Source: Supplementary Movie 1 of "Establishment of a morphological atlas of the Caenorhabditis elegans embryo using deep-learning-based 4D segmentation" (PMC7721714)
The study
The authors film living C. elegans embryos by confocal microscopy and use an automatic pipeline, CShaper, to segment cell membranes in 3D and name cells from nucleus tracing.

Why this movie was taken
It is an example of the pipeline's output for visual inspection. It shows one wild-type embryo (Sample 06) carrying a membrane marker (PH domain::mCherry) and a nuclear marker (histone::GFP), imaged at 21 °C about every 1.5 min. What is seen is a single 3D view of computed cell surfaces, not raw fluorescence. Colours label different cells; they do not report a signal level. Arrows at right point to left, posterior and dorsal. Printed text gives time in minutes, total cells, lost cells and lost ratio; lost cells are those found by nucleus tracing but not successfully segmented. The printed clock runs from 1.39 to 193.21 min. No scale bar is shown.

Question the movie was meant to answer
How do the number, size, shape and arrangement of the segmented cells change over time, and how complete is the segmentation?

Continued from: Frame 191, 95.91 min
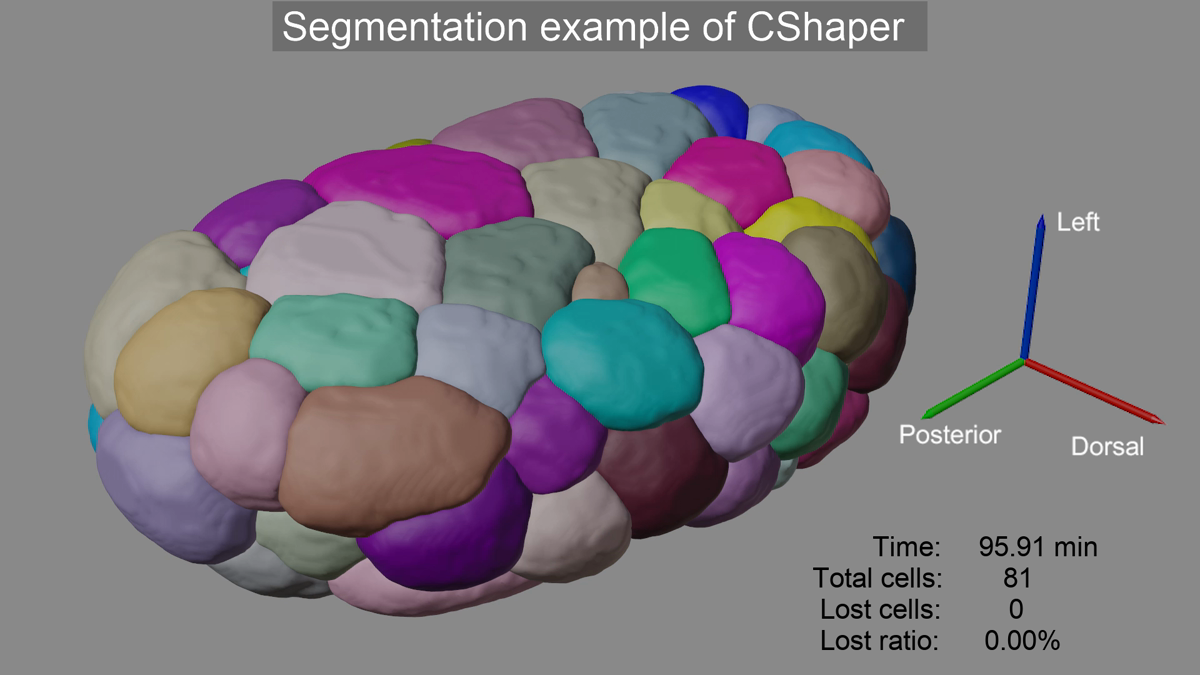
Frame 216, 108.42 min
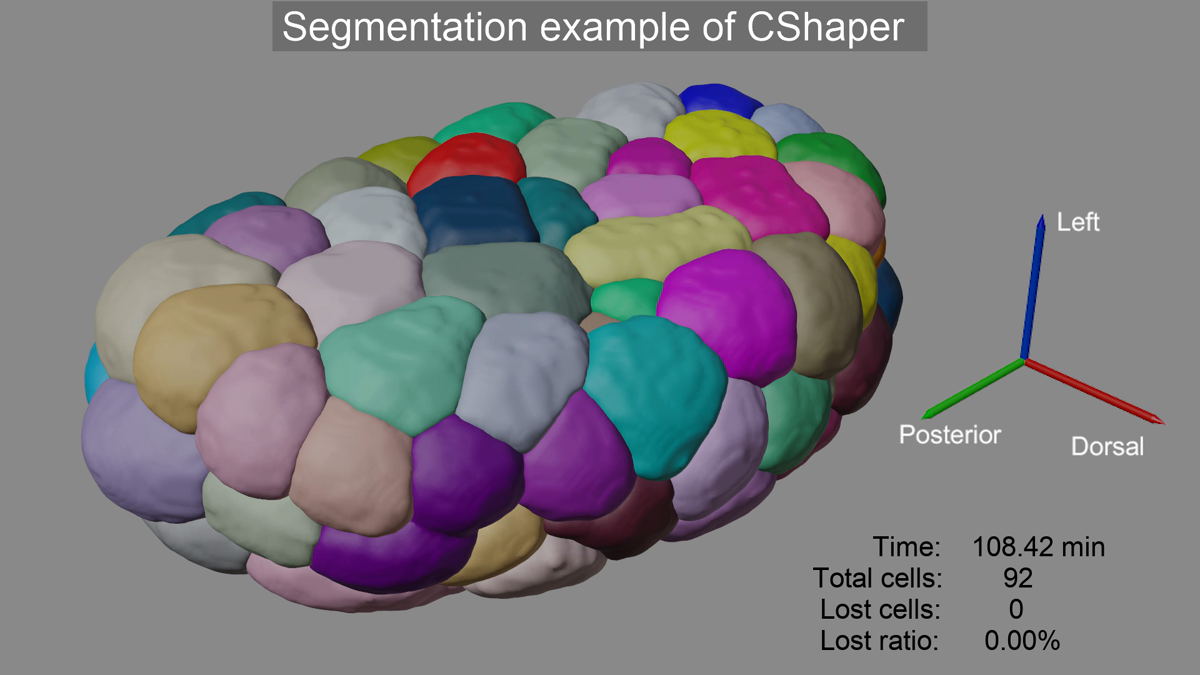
The embryo finishes its AB round, then the germline precursor and the MS lineage divide in turn. The count climbs from 81 to 87 by 100.08 min and holds to 104.25, fitting 64 AB, eight each of MS and C, four E, two D and P4. The surviving partner of the creased posterior-dorsal pair elongates, pinches at 97.30 and is two cells by 98.69. It descends from likely ABplpp, so this is a late AB division, about 3 min after the burst: even sister sublineages are drifting apart.

The cell that has carried P4's identity since P3 divided is two-lobed at 104.25 and two cells at 105.64, the only addition in that frame. This is probably P4 forming the two primordial germ cells, Z2 and Z3, about an hour after P4's birth. Four more cells follow by 108.42 as large MS-derived left-flank cells are replaced by smaller ones, about 26 min after their own birth.

Between divisions, dorsal cells broaden and become wedge-shaped, interlocking across the dorsal surface, probably through post-mitotic relaxation and adhesion. A small flank cell is nearly covered, then shows again, suggesting passive covering rather than ingression. No cell is lost.

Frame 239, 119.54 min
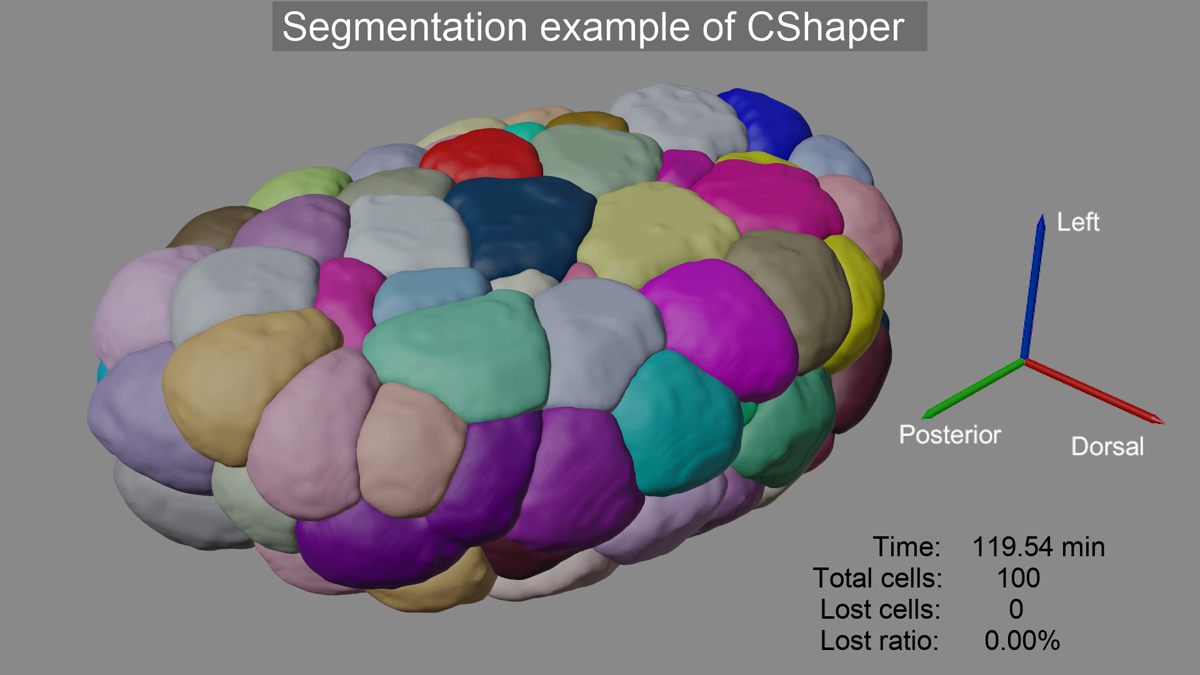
The embryo adds eight cells (92 to 100), mainly through MS and D descendants dividing, while the large dorsal AB cells keep their identities and stay in interphase. The count holds until 111.20 min, then rises by four by 113.98: two neighbouring flank cells, born from MS near 83 min, are each replaced by smaller pairs, and a cell near the ventral edge, two-lobed at 111.20, separates. Both D daughters seen since 75 min then appear to divide: probably the more ventral one by 116.76, and the large posterior one, two-lobed at 118.15, by 119.54, about 42–44 min after their birth. The total approaches the 102 expected for 64 AB, 16 MS, eight E, eight C, four D and two P4 daughters, though hidden divisions leave the split uncertain.

One newborn MS pair shrinks to slivers as dorsal and flank neighbours spread and begin closing over it; two undivided small flank cells also vanish by 119.54. This fits mesodermal ingression, which in other work follows that of the endoderm [PMC3583717], but passive covering or slight embryo rolling could contribute. No cell is lost, so covered cells remain traced and segmented.

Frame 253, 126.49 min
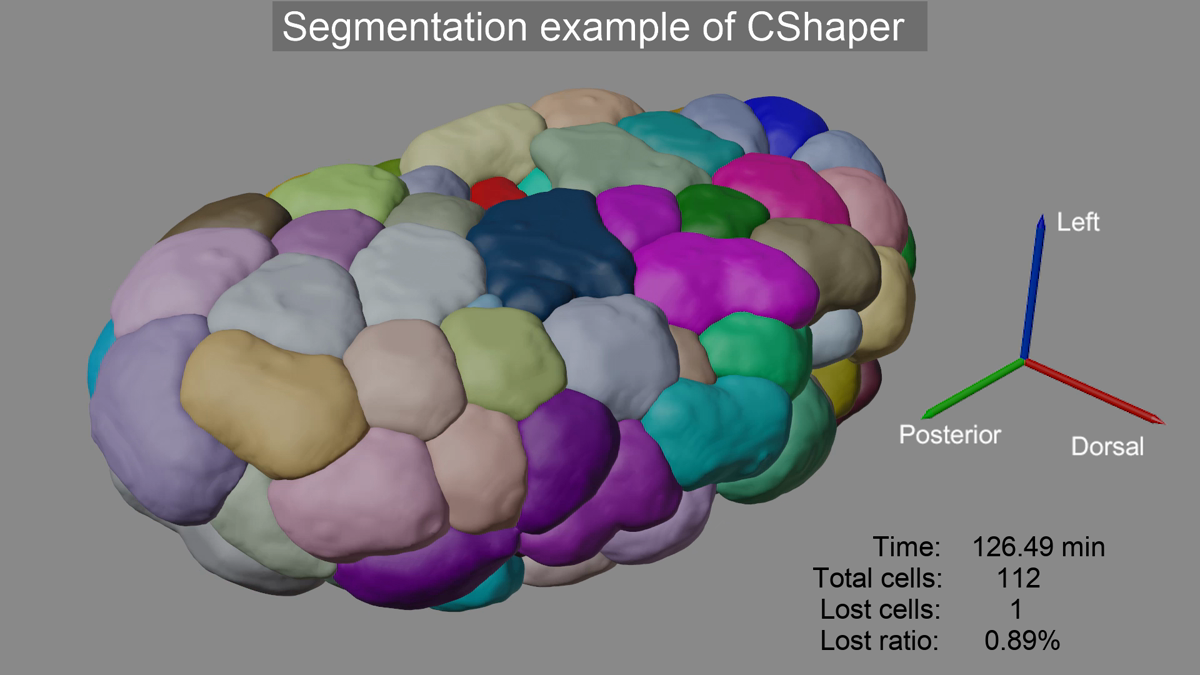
The embryo reaches 102 cells by 122.32 min, matching the predicted plateau, then enters what is probably the next AB cleavage round. The count holds to 123.71, then rises to 105 and 112. A large dorsal cell becomes two-lobed at 125.10 and is two cells by 126.49, and two left-flank cells are also replaced by pairs. A posterior cell rounds up before acquiring a waist, and several dorsal cells are pinched at 126.49, so the round is only beginning. It starts about 30 min after the last one, so AB cycles are probably still lengthening; C cells could contribute too.

The small MS-derived flank cells between the dorsal and left rows shrink or vanish over several frames, which fits continuing ingression, though passive covering remains possible. A left-flank cell behaves differently: it stays broad through 125.10, then is reduced to a small patch in one step at 126.49 as the cell beside it swells and elongates. Covering by a neighbour entering division explains this better than ingression.

One traced cell is now lost, the first. Mitotic or newborn cells may be harder to segment, but its identity is not shown.

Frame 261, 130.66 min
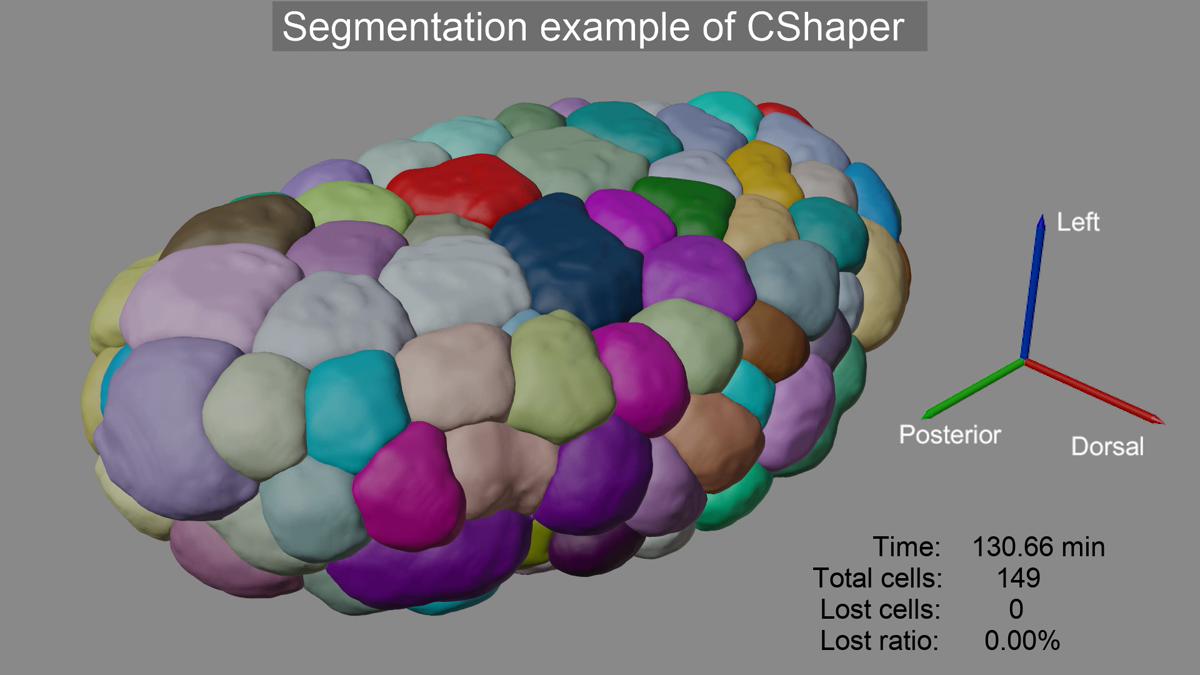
The AB lineage is driving its cleavage round through most of the embryo, probably taking it from 64 toward 128 AB cells. The count climbs from 112 to 129, 140 and 149, so divisions slow from 17 to 9 per frame. About 47 of 64 AB cells would have divided if all additions were AB, but a posterior-right cell descended from C is replaced by two at 127.88, about 36 min after its birth, so the AB share is slightly lower. The round has spread over more frames than the previous burst, suggesting that AB sublineages are losing synchrony.

The waisted dorsal cells resolve first; a posterior-dorsal cell is two-lobed at 127.88 and separate by 129.27, and its dorsal neighbour is waisted at 130.66. The largest posterior cell, C-derived, and large left-flank cells of MS and D descent stay undivided, so sister branches of C now differ in timing.

The left-flank cell reduced to a patch at 126.49 regains its former place and width at 127.88, once its swollen neighbour has become two, so a division had covered it briefly. A small MS-derived flank face covered earlier also reopens at 127.88 and is hidden again by 130.66. Covering can therefore be reversed and need not be ingression. Lost cells return to zero, so the earlier failure was transient.

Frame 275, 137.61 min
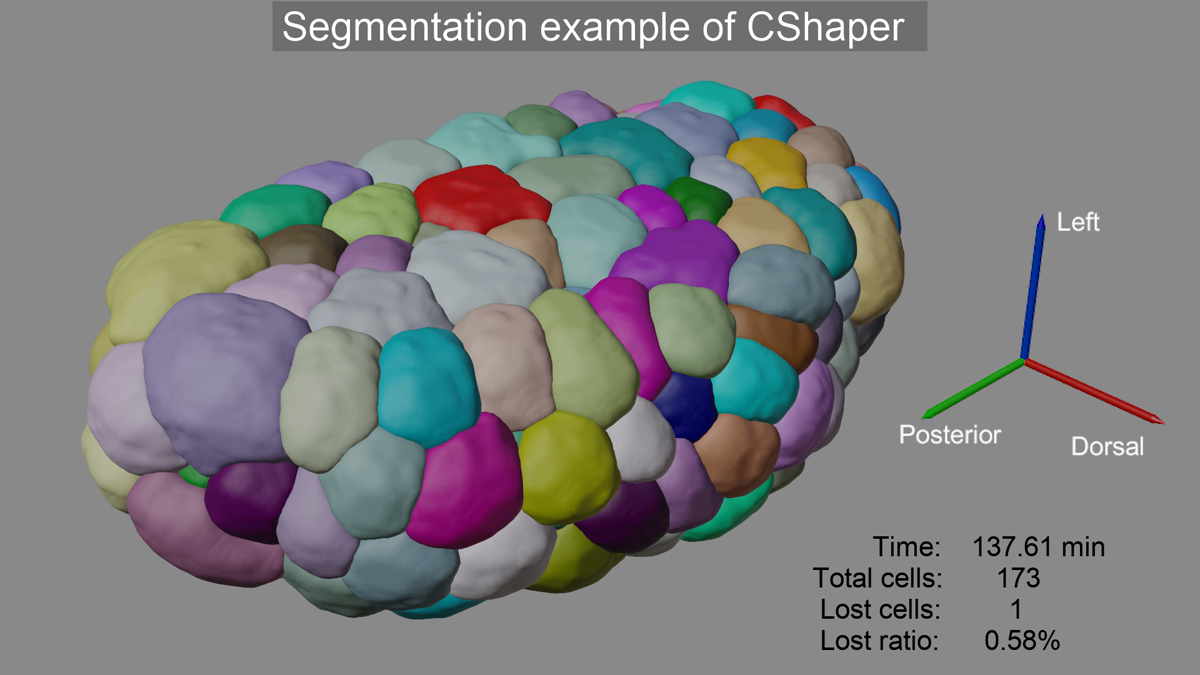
The AB lineage finishes its slow, uneven round, and other lineages join. The count rises 149, 157, 163, 167, 169, 173. Adding 64 AB divisions to the 102-cell plateau gives only 166, so at least seven non-AB divisions must be included by now. MS is one visible source: a large left-flank cell, born from MS near 107 min, keeps its identity until 136.22 and is then replaced by two, a cycle of about 30 min. A posterior-right cell replaced by a smaller pair at 134.83 instead traces to an AB cell born near 96 min, so this AB branch took about 39 min, longer than the roughly 30 min between round onsets.

The waisted dorsal cell separates by 132.05 into two small daughters. Larger dorsal neighbours then close over them until they leave the surface by 137.61. Selective inward movement of these daughters is possible, but neighbours broadening after mitosis could cover them passively. The large C-derived posterior cell also gains exposed surface as the face beside it narrows; spreading or slight embryo rolling could explain this.

One traced cell is lost again at 137.61, after seven frames with none; the surfaces do not reveal which.

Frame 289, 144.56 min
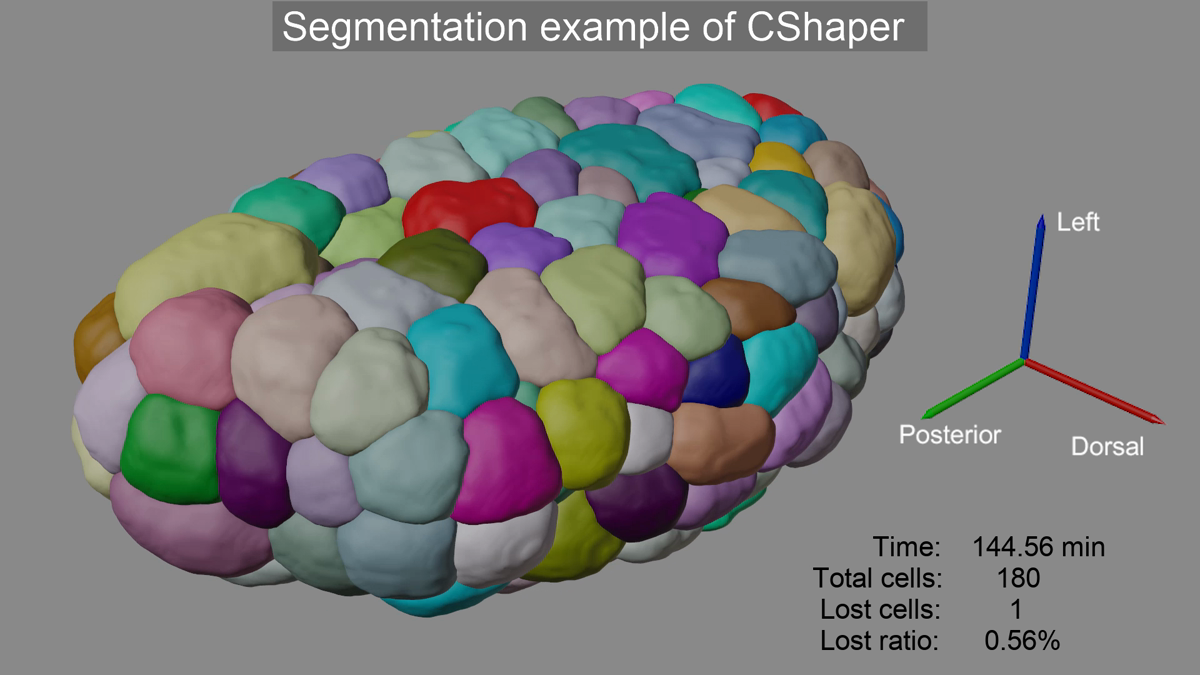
The AB round is over, and the embryo now adds cells in a trickle as slower lineages divide: 173 becomes 176, 177, 178 and 180, about one per minute. The large posterior cell is still whole at 141.78, two-lobed at 143.17 and two cells by 144.56. It has kept its identity since a C cell divided at 94.52, so this C branch took about 50 min, against about 32 min in its previous cycle; in other work C cycles lengthen especially steeply as cells shrink [PMC4309120]. A large left-dorsal cell elongates with a shallow waist and is replaced by two on the same schedule, and a left-flank cell is replaced by two at 139.00. Both were born from MS near 107–108 min, giving MS cycles of about 37 and 31 min.

The undivided dorsal cells keep their identities but exchange neighbours. Two cells flanking an elongated one meet across it by 140.39, leaving it two exposed patches; only the dorsal one persists and then broadens. The change builds over several frames, which suggests junctional remodelling, perhaps helped by pressure from nearby divisions. A sliver-like posterior-right cell also broadens, so reduced exposure need not mean ingression. Losses reach two at 139.00, clear by 140.39, and one is lost again at 144.56.

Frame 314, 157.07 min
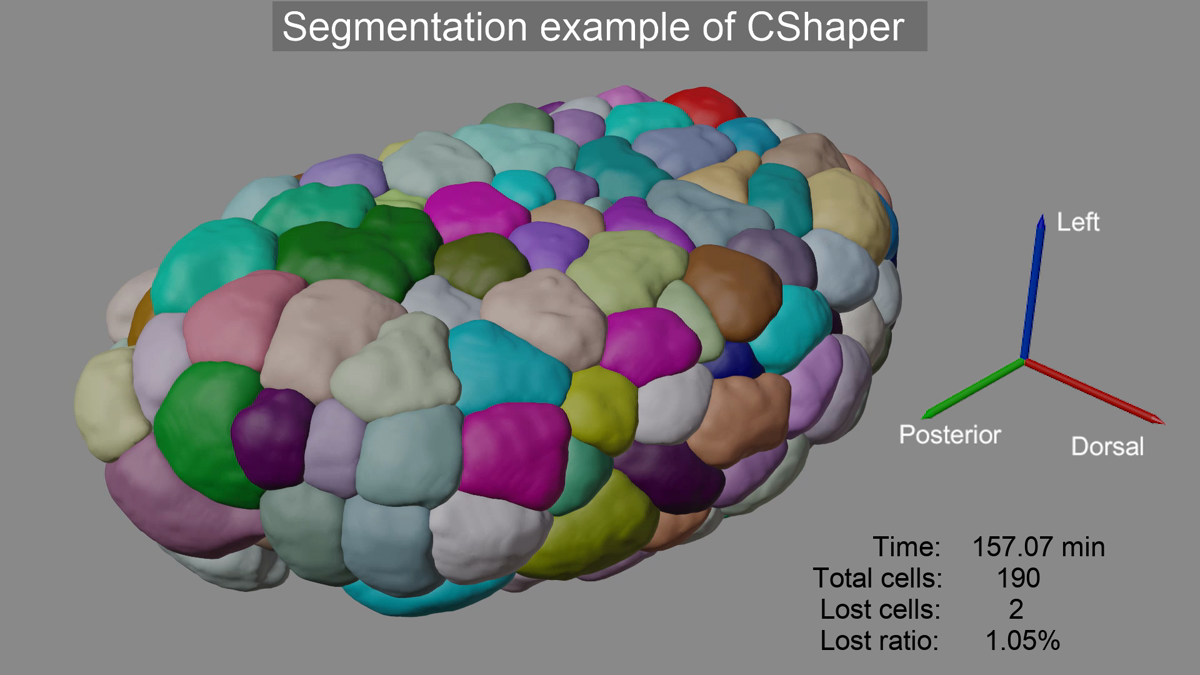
The embryo approaches another plateau between AB rounds, with ten additions in 12.5 min, three by 145.95 min and then fewer than one per minute. The total of 190 fits the earlier 166 plus a doubling of 16 MS and eight C cells, though hidden divisions leave this unproven. A large left-posterior cell, perhaps C- or D-derived, is replaced by two by 145.95, and so is the MS-derived left cell that a dividing neighbour had briefly covered near 126 min, though only one daughter is clearly exposed.

An AB-derived posterior-dorsal cell, born near 135 min, is missing from 147.34 to 150.12, leaving a hole onto deeper cells, then returns with the same identity at 151.51. Neighbours do not seal the gap, so this is missed segmentation, not ingression or death, and lost cells need not be newborns.

Missed boundaries can also look like movement. Between 151.51 and 157.07 a tract of the left-dorsal surface switches back and forth between two neighbours from one frame to the next, while the cell that had stood there all but vanishes. Living cells are unlikely to exchange territory so abruptly and repeatedly, so this is probably unstable segmentation, not repacking. A slower change, one posterior daughter broadening as the face beside it narrows, is more likely to be real.

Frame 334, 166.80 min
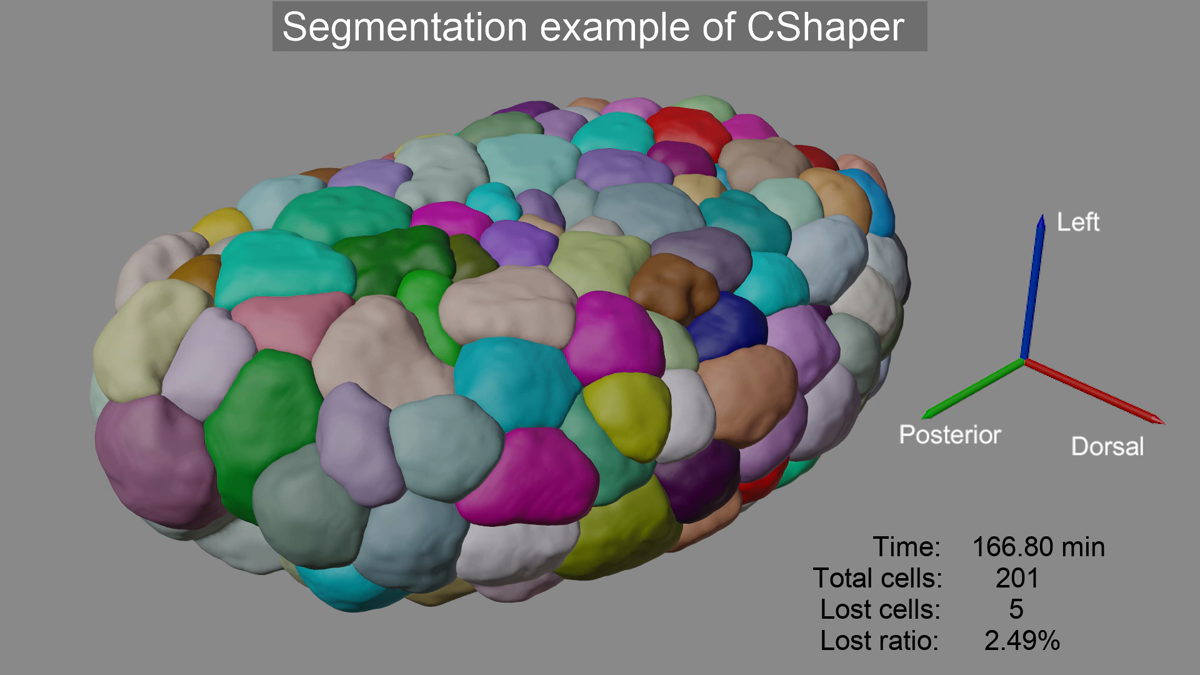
The embryo leaves its plateau slowly, adding about one cell per frame from 190 to 195 by 162.63 min, then reaching 200 by 165.41 and 201 by 166.80. Doubling of eight E and four D cells would give 202, and dividing internalised E cells would add few surface faces. However, several anterior-left cells and one near the right side have been replaced by new identities, so the first AB cells of the next round may already be contributing.

The AB-derived posterior-dorsal cell missed near 149 min is enlarged at 159.85, with a small detached fragment, then vanishes at 161.24 as the cell beside it fills most of the space. Its anterior neighbour is absent at 158.46, 164.02 and 166.80 but present with the same identity in between, and when it is absent adjacent cells expand into its place. Another posterior cell takes a different identity for one frame at 164.02. A cell cannot leave and return this quickly, so surfaces that close over a gap can also be failed segmentation, and neither disappearance is evidence for ingression. Lost cells fluctuate between zero and six. Nothing visible establishes cell death, and the detached fragment is probably a segmentation error.

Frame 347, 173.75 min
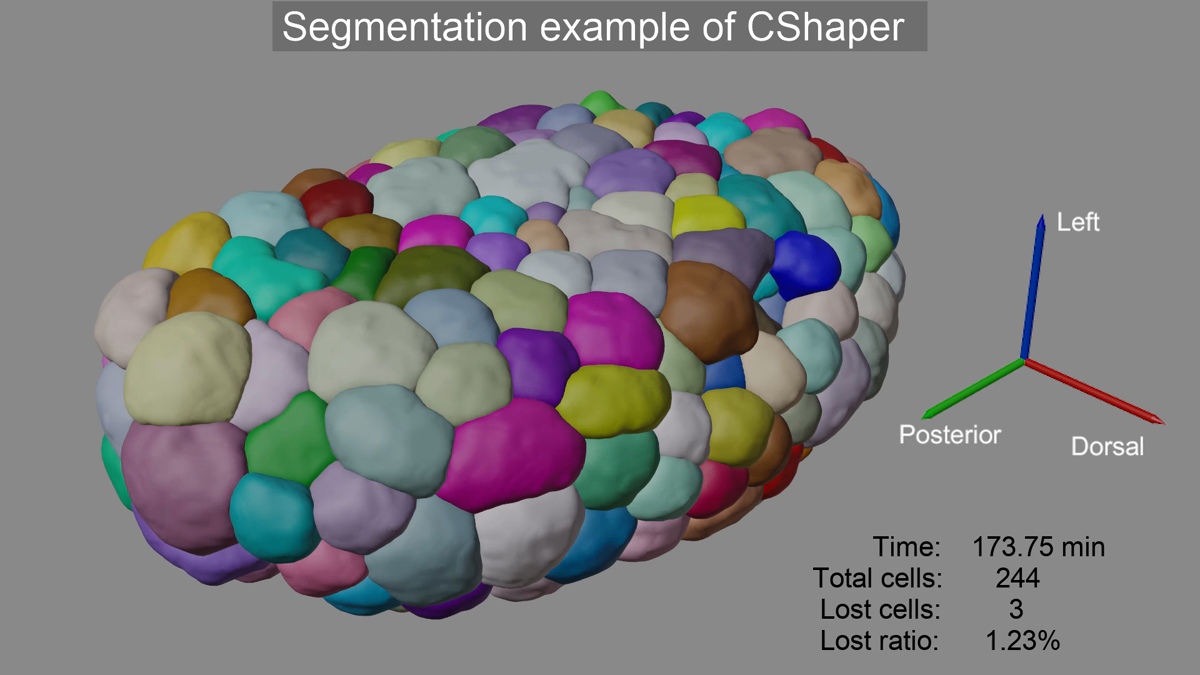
The AB lineage is probably well into its next cleavage round, about 43 min after the last one began versus 30 min before, so its cycles keep lengthening. The count rises from 201 to 204, then by about ten per frame to 244. If most additions are AB, about a third of 128 AB cells have divided, without the earlier sharp burst, consistent with growing asynchrony between sublineages.

A posterior-dorsal cell is two-lobed at 168.19 min and two cells by 169.58; a neighbour is waisted then and divided by 170.97. Anterior-dorsal and left-posterior cells follow by 172–174 min. New daughters settle beside a large undivided posterior cell whose exposed face shrinks, while a nearby small cell disappears from the surface, probably through crowding and covering.

A dorsal cell is missed at 168.19 but returns with the same identity, showing that failed segmentation can mimic disappearance. Lost cells fluctuate between two and six, perhaps because cells are smaller and often mitotic.

